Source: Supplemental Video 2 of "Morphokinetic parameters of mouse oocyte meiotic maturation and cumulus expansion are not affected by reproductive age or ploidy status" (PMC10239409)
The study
The authors isolate denuded oocytes and intact cumulus-oocyte complexes (COCs, an oocyte surrounded by cumulus cells) from reproductively young (6–12 weeks) and old (13–15 months) CD1 female mice, mature them in a closed time-lapse incubator (EmbryoScope+), and compare morphology and timing between ages and with egg ploidy.

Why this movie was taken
It shows intact COCs, collected after PMSG stimulation and released from the arresting drug milrinone, in medium with serum and EGF. Left panel, labelled Young COC (Well 6); right panel, labelled Old COC (Well 3). Each COC sits in a round microwell about 250 µm across. Transmitted-light imaging under low-intensity red LED, no fluorescent marker. Images were taken every 10 min at 11 focal planes; the printed clock runs from 0.1 h to 15.9 h after placement in the incubator. No scale bar in the first and last frames.

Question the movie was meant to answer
How does the cumulus layer around the oocyte behave over the maturation period, and does this differ between COCs from young and old mice?

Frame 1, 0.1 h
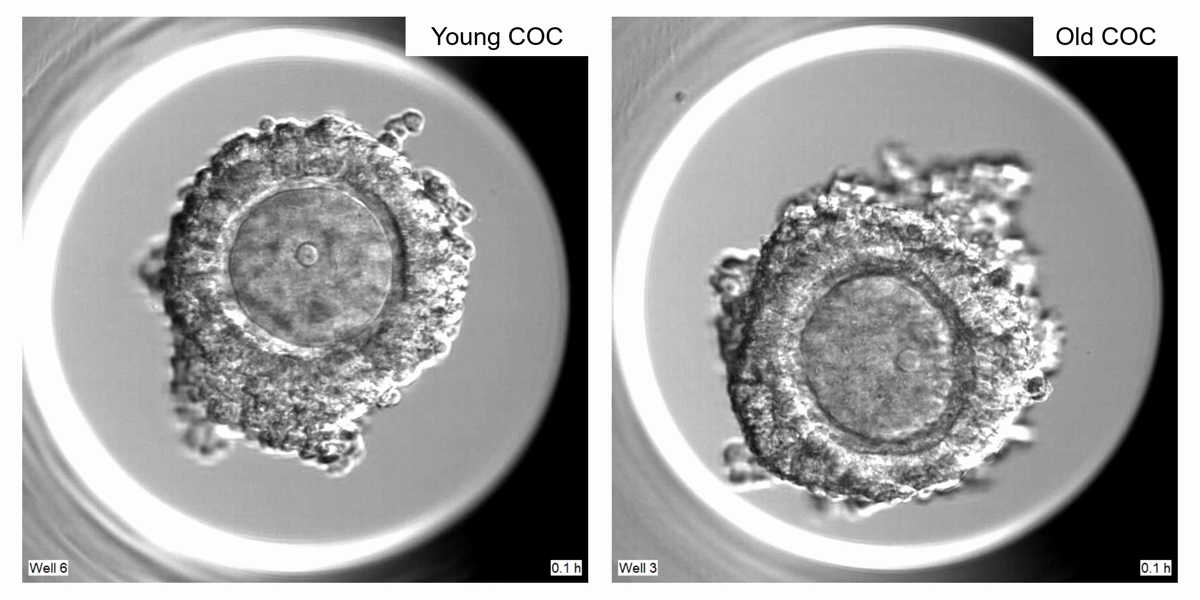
Each cumulus-oocyte complex is still in its pre-maturation state: an immature oocyte held in prophase I, wrapped by its zona pellucida and several layers of tightly packed cumulus cells. In both oocytes a single round nucleolus stands out, central in the young one and off-centre in the old one. This implies that the germinal vesicle is intact, although its envelope is hard to make out.

Cumulus cells reach the oocyte through transzonal projections, supplying metabolites and cGMP. In the follicle, that cGMP inhibits PDE3A, keeping cAMP high and meiosis arrested; milrinone did the same job here. With it removed, PDE3A should lower cAMP, letting CDK1 drive germinal vesicle breakdown and meiosis I.

In parallel, EGF normally makes cumulus cells, enabled by oocyte factors such as GDF9 and BMP15, secrete hyaluronan. Serum inter-α-inhibitor supplies the heavy chains that crosslink it into a matrix, spreading the cells apart. The movie tests whether age alters this expansion.

Neither cumulus has visibly expanded, since its cells remain crowded against the zona. The old complex carries more ragged clumps at its edge, but these may reflect isolation, and one complex per age cannot establish an age effect.

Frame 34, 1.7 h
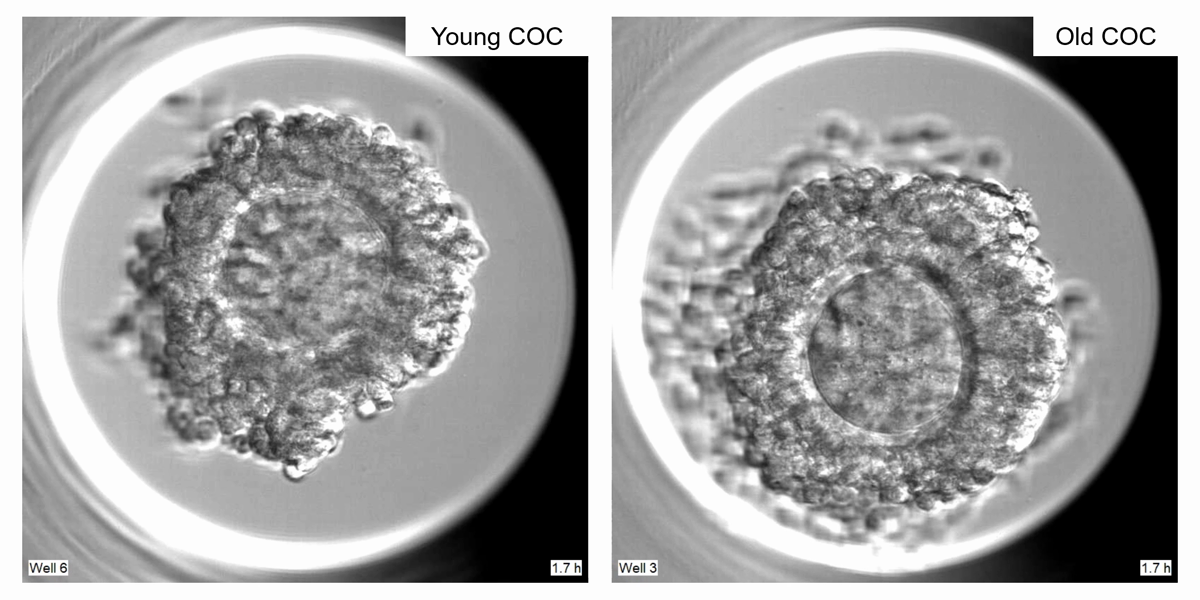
Both oocytes have probably resumed meiosis, because their nucleoli have dissolved or left view. Each first moved: the young one travelled from the centre toward the cortex, by roughly 15–20 µm, and was still sharp at 0.9 h but gone by 1.2 h; the old one was still visible at 0.6 h and gone by 0.8 h. With milrinone gone, rising CDK1 activity would dissolve the nucleolus and nuclear envelope. Denuded oocytes from the same study lose theirs on the same schedule (by 0.7–1.0 h), and the old oocyte's outline stays sharp, so breakdown is more likely than a focus shift. A lead of a few tens of minutes in one oocyte is not an age difference.

The cumulus cells are loosening at the periphery, where they look rounder and more individually outlined. The old complex's ragged clumps have settled into a rounder mass, while blurred cells fan out around it, more than around the young one, probably because outer cells are settling or crawling onto the well floor. The inner layers remain packed against the zona, so this is not yet clear matrix-driven expansion, which normally takes hours of *Has2* induction and hyaluronan synthesis.

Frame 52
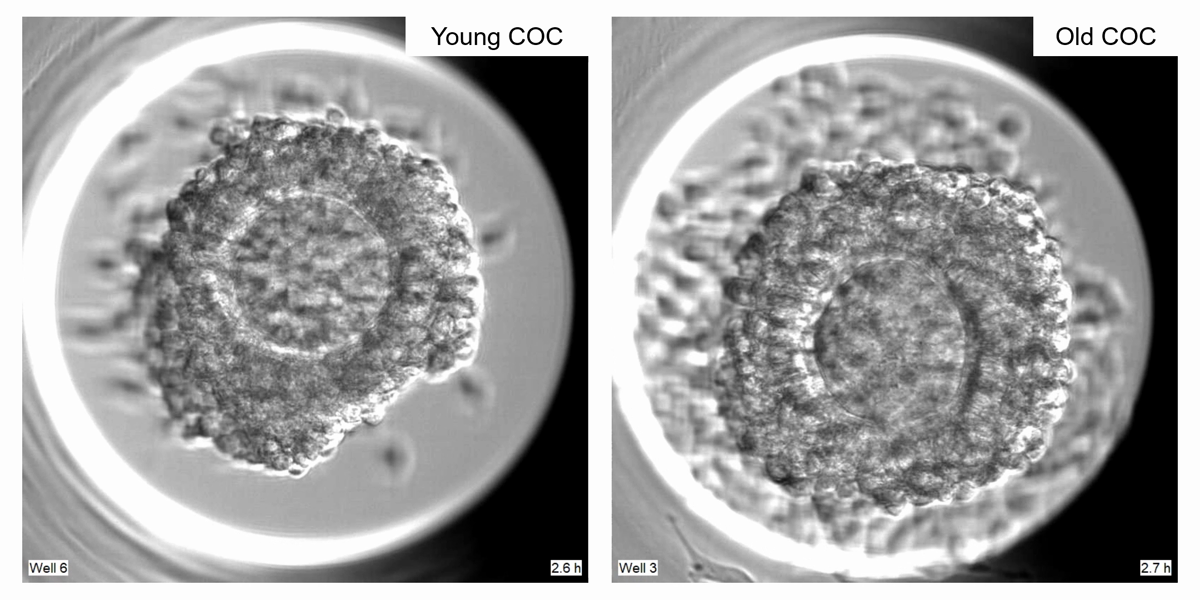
The cumulus cells are leaving the old complex faster than the young one, while the core of both stays compact. Around the old complex, a sheet of blurred cells has widened on nearly every side and now reaches the well wall in places. The young complex has gained a smaller fringe and a few isolated cells. Since neither in-focus mass has clearly enlarged, outer cells are probably crawling across the floor, as granulosa cells do on culture surfaces. Hyaluronan-driven expansion should instead push the whole layer apart and carry its cells outward in a matrix. From about 2.1 h, thin, elongated shapes at the old well's lower rim look like spread, migrating cells, though their origin is uncertain.

The inner cumulus cells still hug both zonae, so contact with the oocyte may persist, although transzonal projections are not resolved. Neither nucleolus has reappeared, which modestly favours germinal vesicle breakdown over a focus shift, but overlying cumulus still blocks a firm reading in the young oocyte.

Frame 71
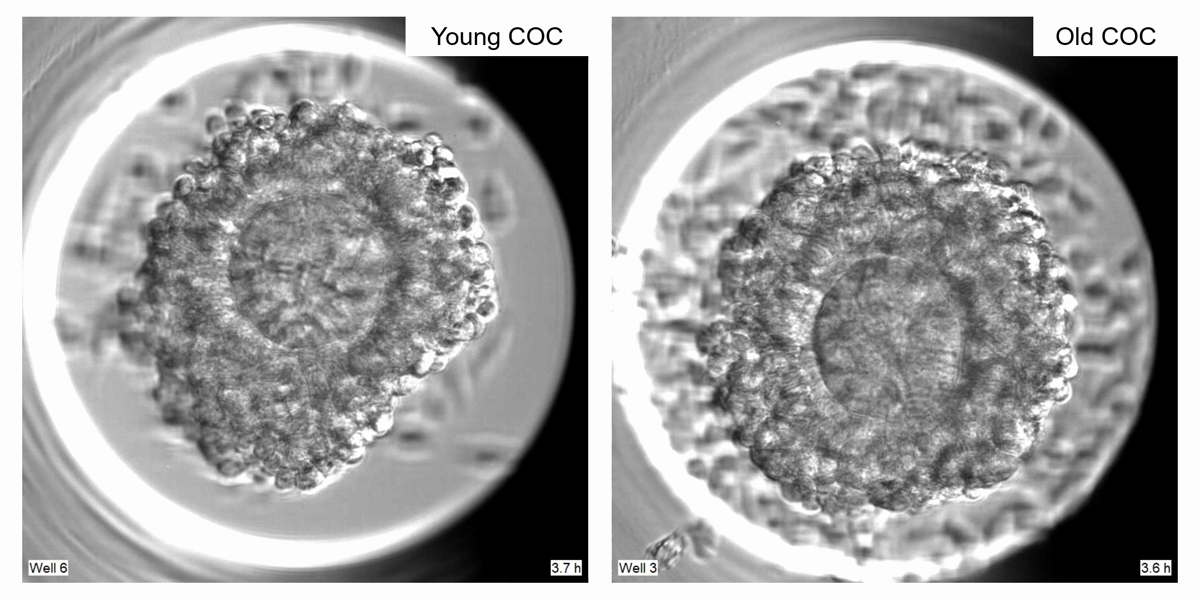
The cumulus of both complexes is starting to loosen as a layer, beyond simply shedding cells onto the floor. Both compact masses have grown slightly, more clearly in the young one, where the notch in its flank has filled out and rim cells now stand out as separate round beads. The change is gradual, and its timing fits early matrix assembly: in mouse complexes, EGF-type signalling induces *Has2* within a few hours, and hyaluronan then accumulates. Weakened cell–cell adhesion or flattening of the complex could look similar, so expansion is only probable.

Floor cells keep dispersing. Young cells have scattered toward the well wall as separate individuals, while the old complex's sheet now surrounds it, with wider gaps on some sides.

Around and over both oocytes, fine radial streaks have become clearer, especially in the young complex. These probably reflect inner cumulus cells elongating toward the zona, although a focus shift could reveal them. Those inner cells remain attached, and neither nucleolus has returned.

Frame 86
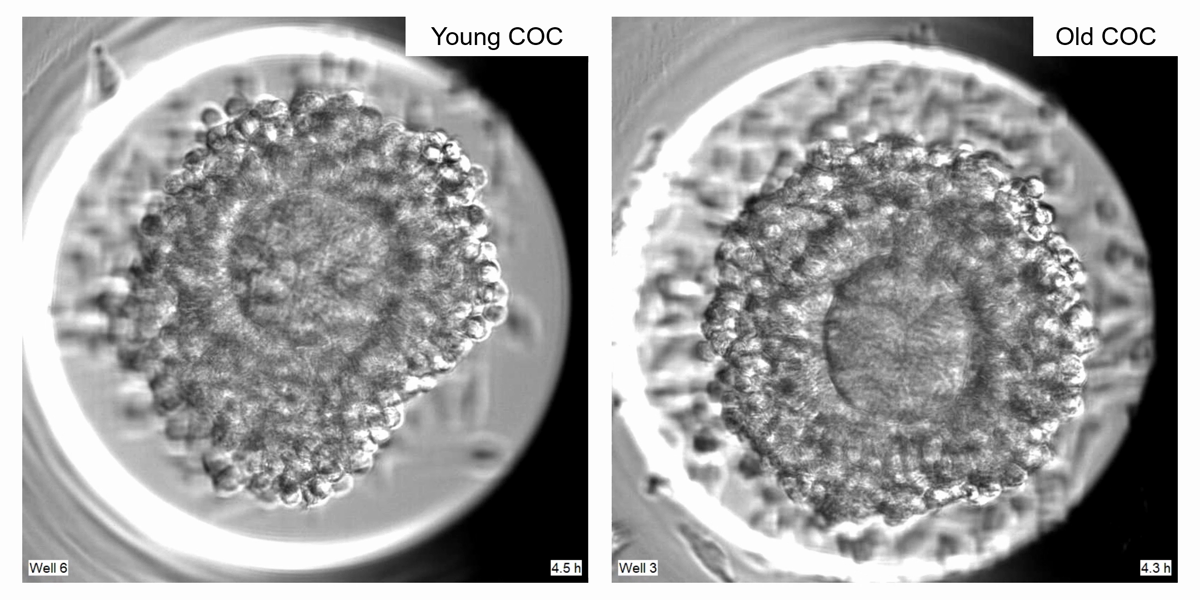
The cumulus of both complexes keeps expanding as a layer, and the old one now keeps pace with the young. Each in-focus mass has widened slightly on most sides, gradually rather than in one jump, and rim cells bulge out as rounder, more separate beads. This steady, all-round swelling strengthens the case for early hyaluronan accumulation between the cells, although rounding from weakened adhesion probably contributes. The earlier lead of the young complex therefore looks minor.

Expansion is still mostly peripheral. Inner cumulus cells remain radially aligned against the old oocyte's zona, so they may still be coupled to it, while overlying cells increasingly blur the young oocyte's edge.

The shed cells are actively migrating: those around the old complex look more drawn out, and a pointed, spread cell has appeared beyond the young well's rim, with elongated ones outside the old well. Crawling thus runs alongside expansion. Neither oocyte shows a nucleolus or a recognisable polar body, so meiotic stage remains unresolved.

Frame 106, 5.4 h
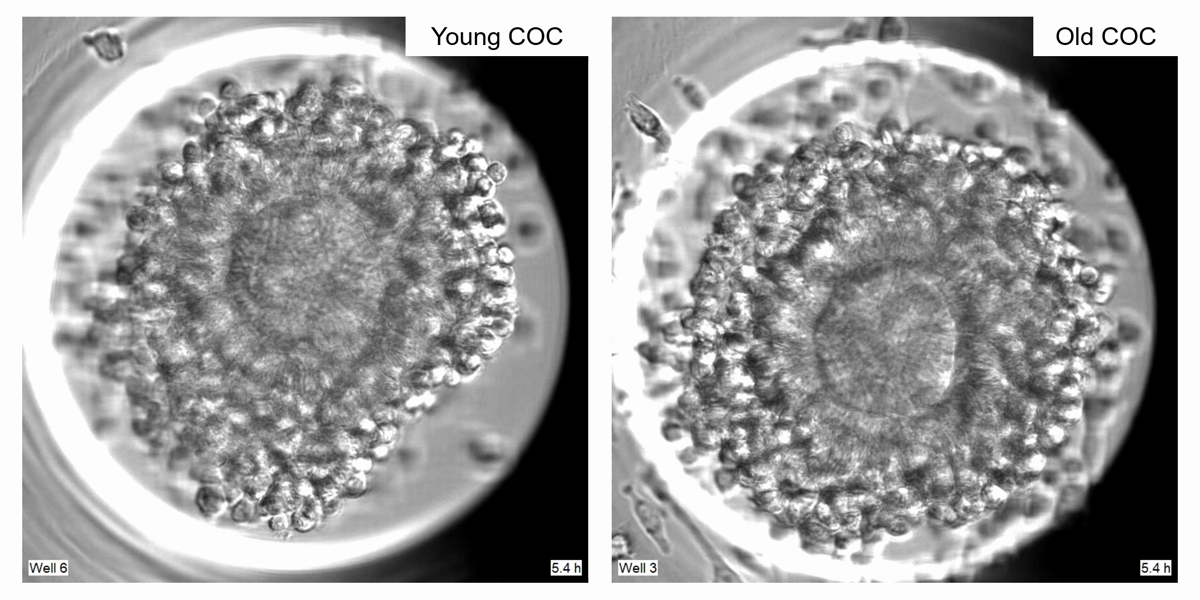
The cumulus of both complexes is expanding further, and the loosening now reaches below the rim into the outer layers. Each mass has gained roughly a sixth to a fifth in area over about an hour, so neither age is pulling ahead. The young complex has widened on nearly every side, least along its flat flank. The old one has widened unevenly, mostly where its flattened lower flank has bulged outward. Cells that were packed together are now rounded beads with bright gaps between them, most clearly in the old complex. Cells separating while staying together as one layer fits hyaluronan matrix filling the spaces between them, though the matrix itself is invisible here.

The innermost cells behave differently. Around the old oocyte they form a finely streaked radial collar against the zona, probably elongated corona cells still anchored by projections, so expansion is running from the outside in. Their coupling to the oocyte cannot be judged.

Shed cells remain motile: the pointed cell outside the young well has retracted into a compact shape, and spindle-shaped cells outside the old well have shifted. Neither oocyte shows a recognisable polar body.

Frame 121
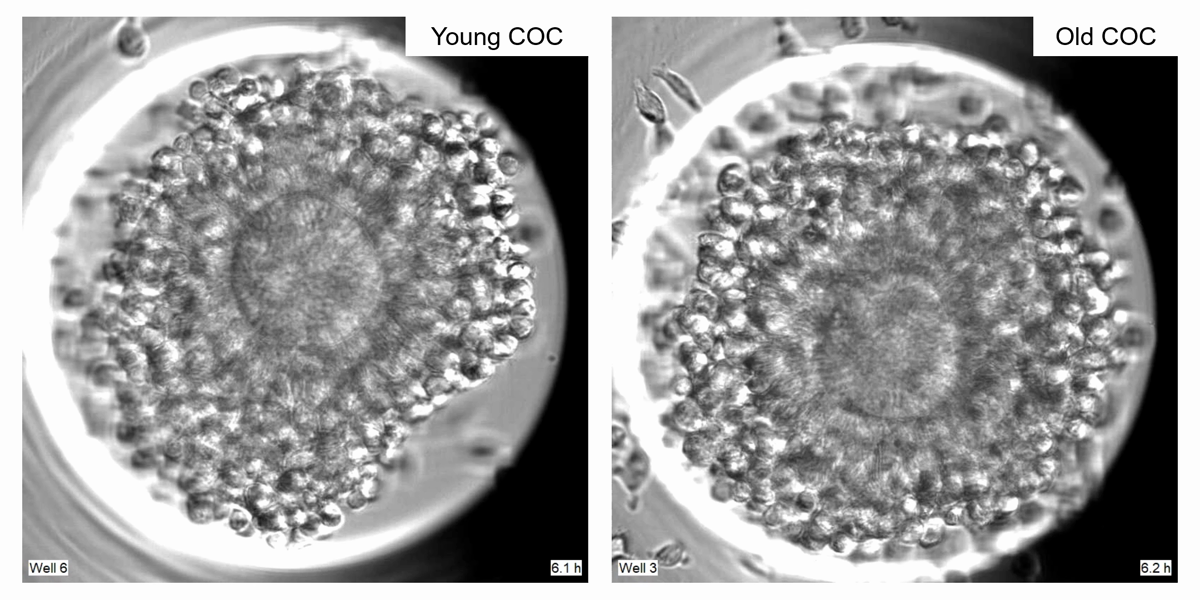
The cumulus of both complexes keeps expanding, and the young one now widens on most sides, including flanks that lagged earlier; the flat flank facing open medium also advances, but at about half that pace (4–5 µm). The old mass gains less, but its rim cells have become larger-looking, rounder beads with wider gaps. The change is gradual, as expected if hyaluronan is still accumulating, with cell rounding contributing. Neither age is clearly ahead.

The inner cumulus stays radially organised. A streaked collar now shows around the young oocyte too, so the corona cells of both complexes probably remain elongated toward the zona while the outer layers separate. The old oocyte's sharp outline has progressively faded, most likely because the swelling cumulus lifts it out of focus or covers it, so this says nothing about meiosis. No polar body can be recognised.

Outside the wells, the compact cell by the young complex has crawled roughly 10 µm along the rim and rounded up, whereas two cells by the old complex have stretched into spindles.

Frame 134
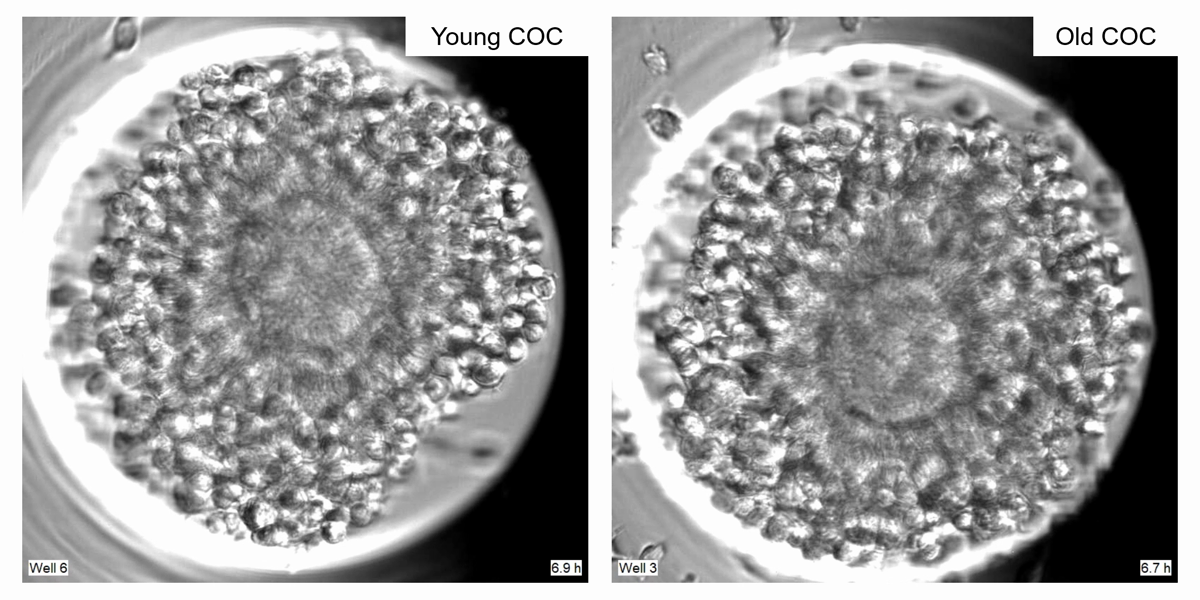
The cumulus of both complexes is still expanding, and the walls of the microwells are beginning to limit it. Each mass now covers about twice its starting area. The young layer has advanced most toward the wall on its leading side, where a separate bead-like cell now sits almost at the wall, and its long-flat flank has moved about 6 µm into open medium while staying fairly straight. The old layer has gained about as much per hour, and its rim is close to the wall along much of its edge. From here, confinement could hide further swelling or an age difference in width.

Loosening is also moving inward: rounded, separate cells now fill a broader band in both layers, as expected if hyaluronan is accumulating between them. The radially streaked corona persists around both zonae, so the innermost cells have not visibly detached. The young oocyte's outline has faded, probably beneath overlying cumulus, and no polar body can be recognised.

Outside the old well, both spindle cells have retracted into compact shapes, so their stretching was reversible, consistent with crawling.

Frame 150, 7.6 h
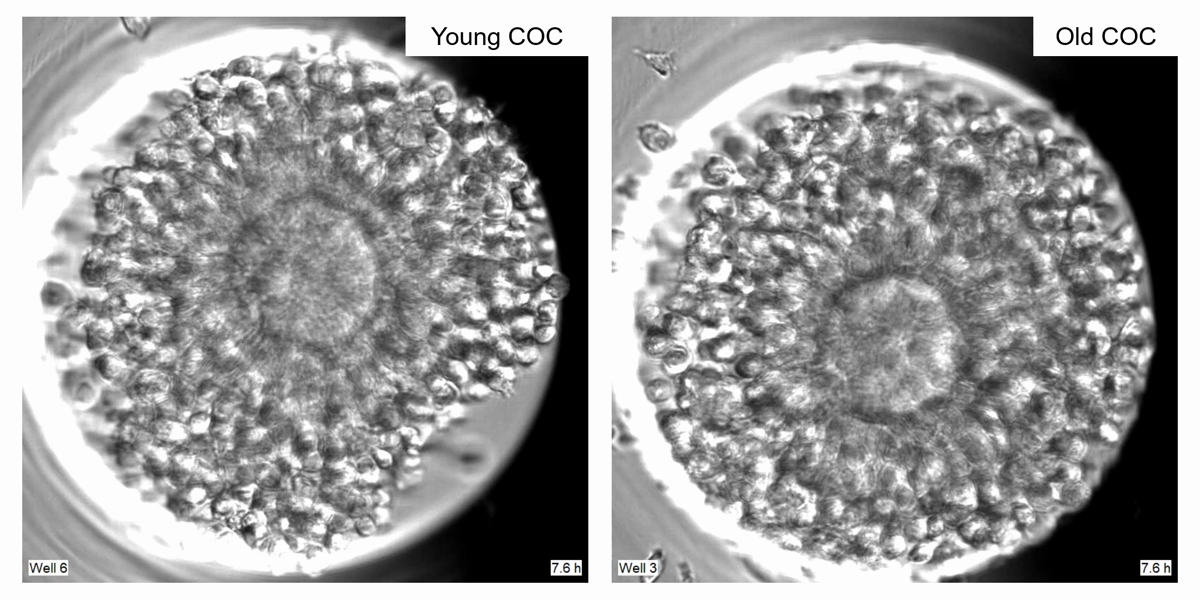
The cumulus of both complexes is still expanding gradually, and the loosening now reaches deeper. Cells once crowded midway through each layer stand apart, many in rows pointing toward the oocyte, as if accumulating hyaluronan spreads them along radial lines. The streaked corona persists around both zonae, so the innermost cells probably remain anchored.

Outward gain is slowing but not over. The young complex's leading bead-like cell has moved several micrometres to overlap the well wall, the old layer has filled more of its remaining margin, and the young flank facing open medium has edged 3–4 µm outward while staying largely flat.

The old oocyte's outline and mottled interior have steadily sharpened, and the young one's have cleared slightly. Thinner overlying cumulus could explain this, but so could a focus shift. From about 7.2 h, a second faint contour sets a shallow cap apart from the main body at one pole of the young oocyte. This could be a first polar body beginning to form, since a denuded young oocyte in the same study extruded one between 7.3 and 7.7 h, but cells lying over the edge could draw the same line. The old oocyte shows no such cap.

Outside the old well, one shed cell has spread into a triangle and another has crawled along the wall.

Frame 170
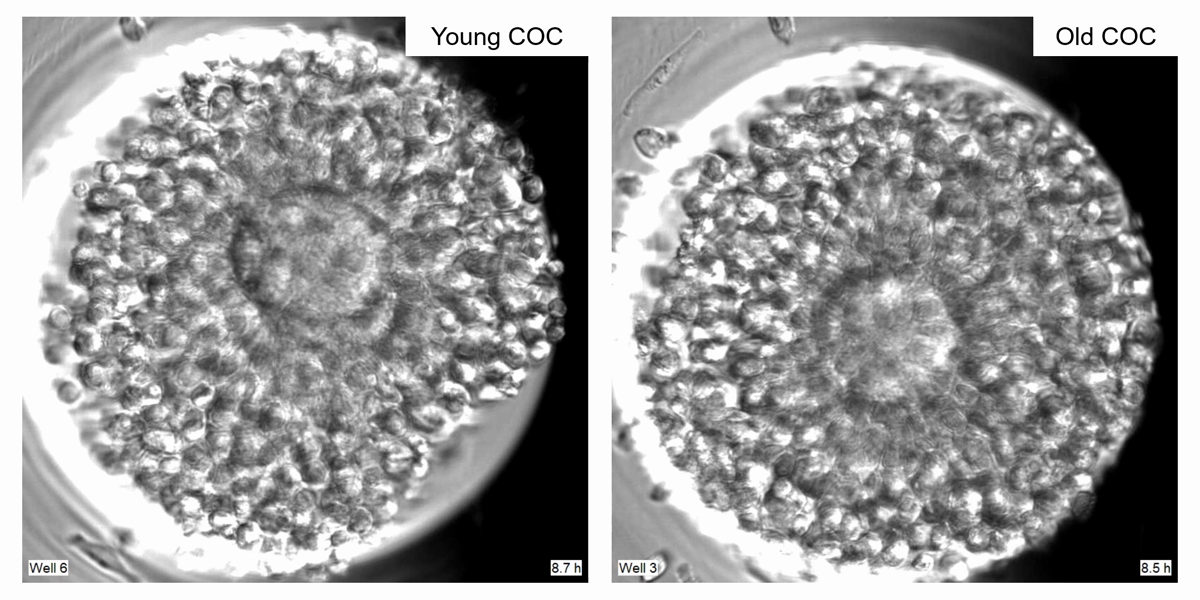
The cumulus of both complexes is still expanding, but now more by cells spacing apart within the layer than by its edge advancing. Rounded, individually outlined cells fill more of both layers, and several rim cells overlap the well walls. Where room remains, the edge still creeps: the young complex's flat flank has moved about 4–5 µm into open medium. Continued hyaluronan accumulation fits this, with the walls limiting spread. Neither age is clearly ahead.

The young oocyte has probably extruded its first polar body. By 8.0 h a closed, lens-shaped body about 15 µm thick and 35 µm long lies flattened at one pole, and the main oocyte's contour turns inward beside it. Denuded oocytes from the same study gain a body of this size and shape between 7.3 and 8.1 h, and single cumulus cells are much smaller. Cumulus still lies over the oocyte and no DNA is labelled, so this stays probable. Between 8.3 and 8.5 h the oocyte shifted by a few micrometres, so it rolled or the focus changed, but the lens remained. The old oocyte's edge has softened, with fine corona strands still running to it, and it shows no comparable body.

Outside the old well, the triangular cell has stretched into a long spindle, so shed cells remain motile.

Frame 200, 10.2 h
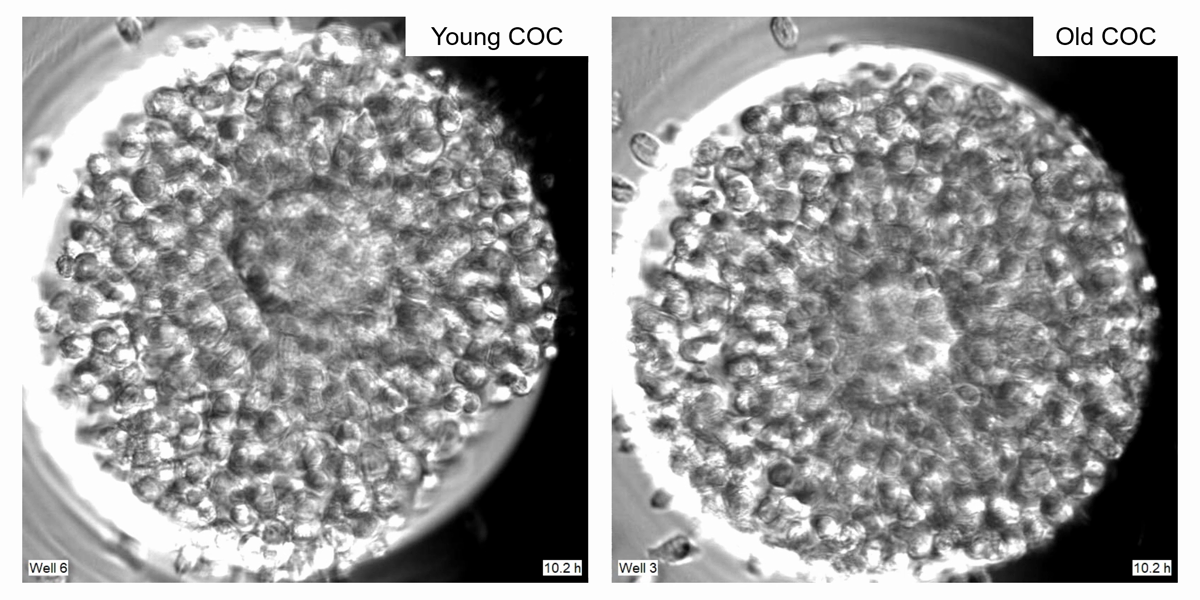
The cumulus of both complexes is now loosening close to the oocyte, while its outer edge advances only where room remains: about 10 µm into the last gap above the old complex, which now meets the wall there, and about 4 µm along the young flank facing open medium. In the old complex, rounded, separately outlined cells have gradually replaced much of the radial streaking, and by about 9.6 h they crowd the oocyte's border and leave less of it visible. Continued hyaluronan accumulation could be separating the inner layers, and corona cells may be starting to round up as their projections withdraw, but expanded cells lying over a still-anchored corona would look similar. The young complex shows the same beading, yet keeps an orderly row of corona cells along one side of its oocyte. One pair cannot make this an age difference.

The lens at the young oocyte's pole, probably its first polar body, has gradually lost its closed outline, leaving a dark border beside the corona row. Overlying beaded cells or a change of focus would hide it, so its fading does not argue against extrusion. The old oocyte shows no recognisable polar body.

The long spindle cell outside the old well has retracted, and one by the young well contracted, then left view, so shed cells still crawl.

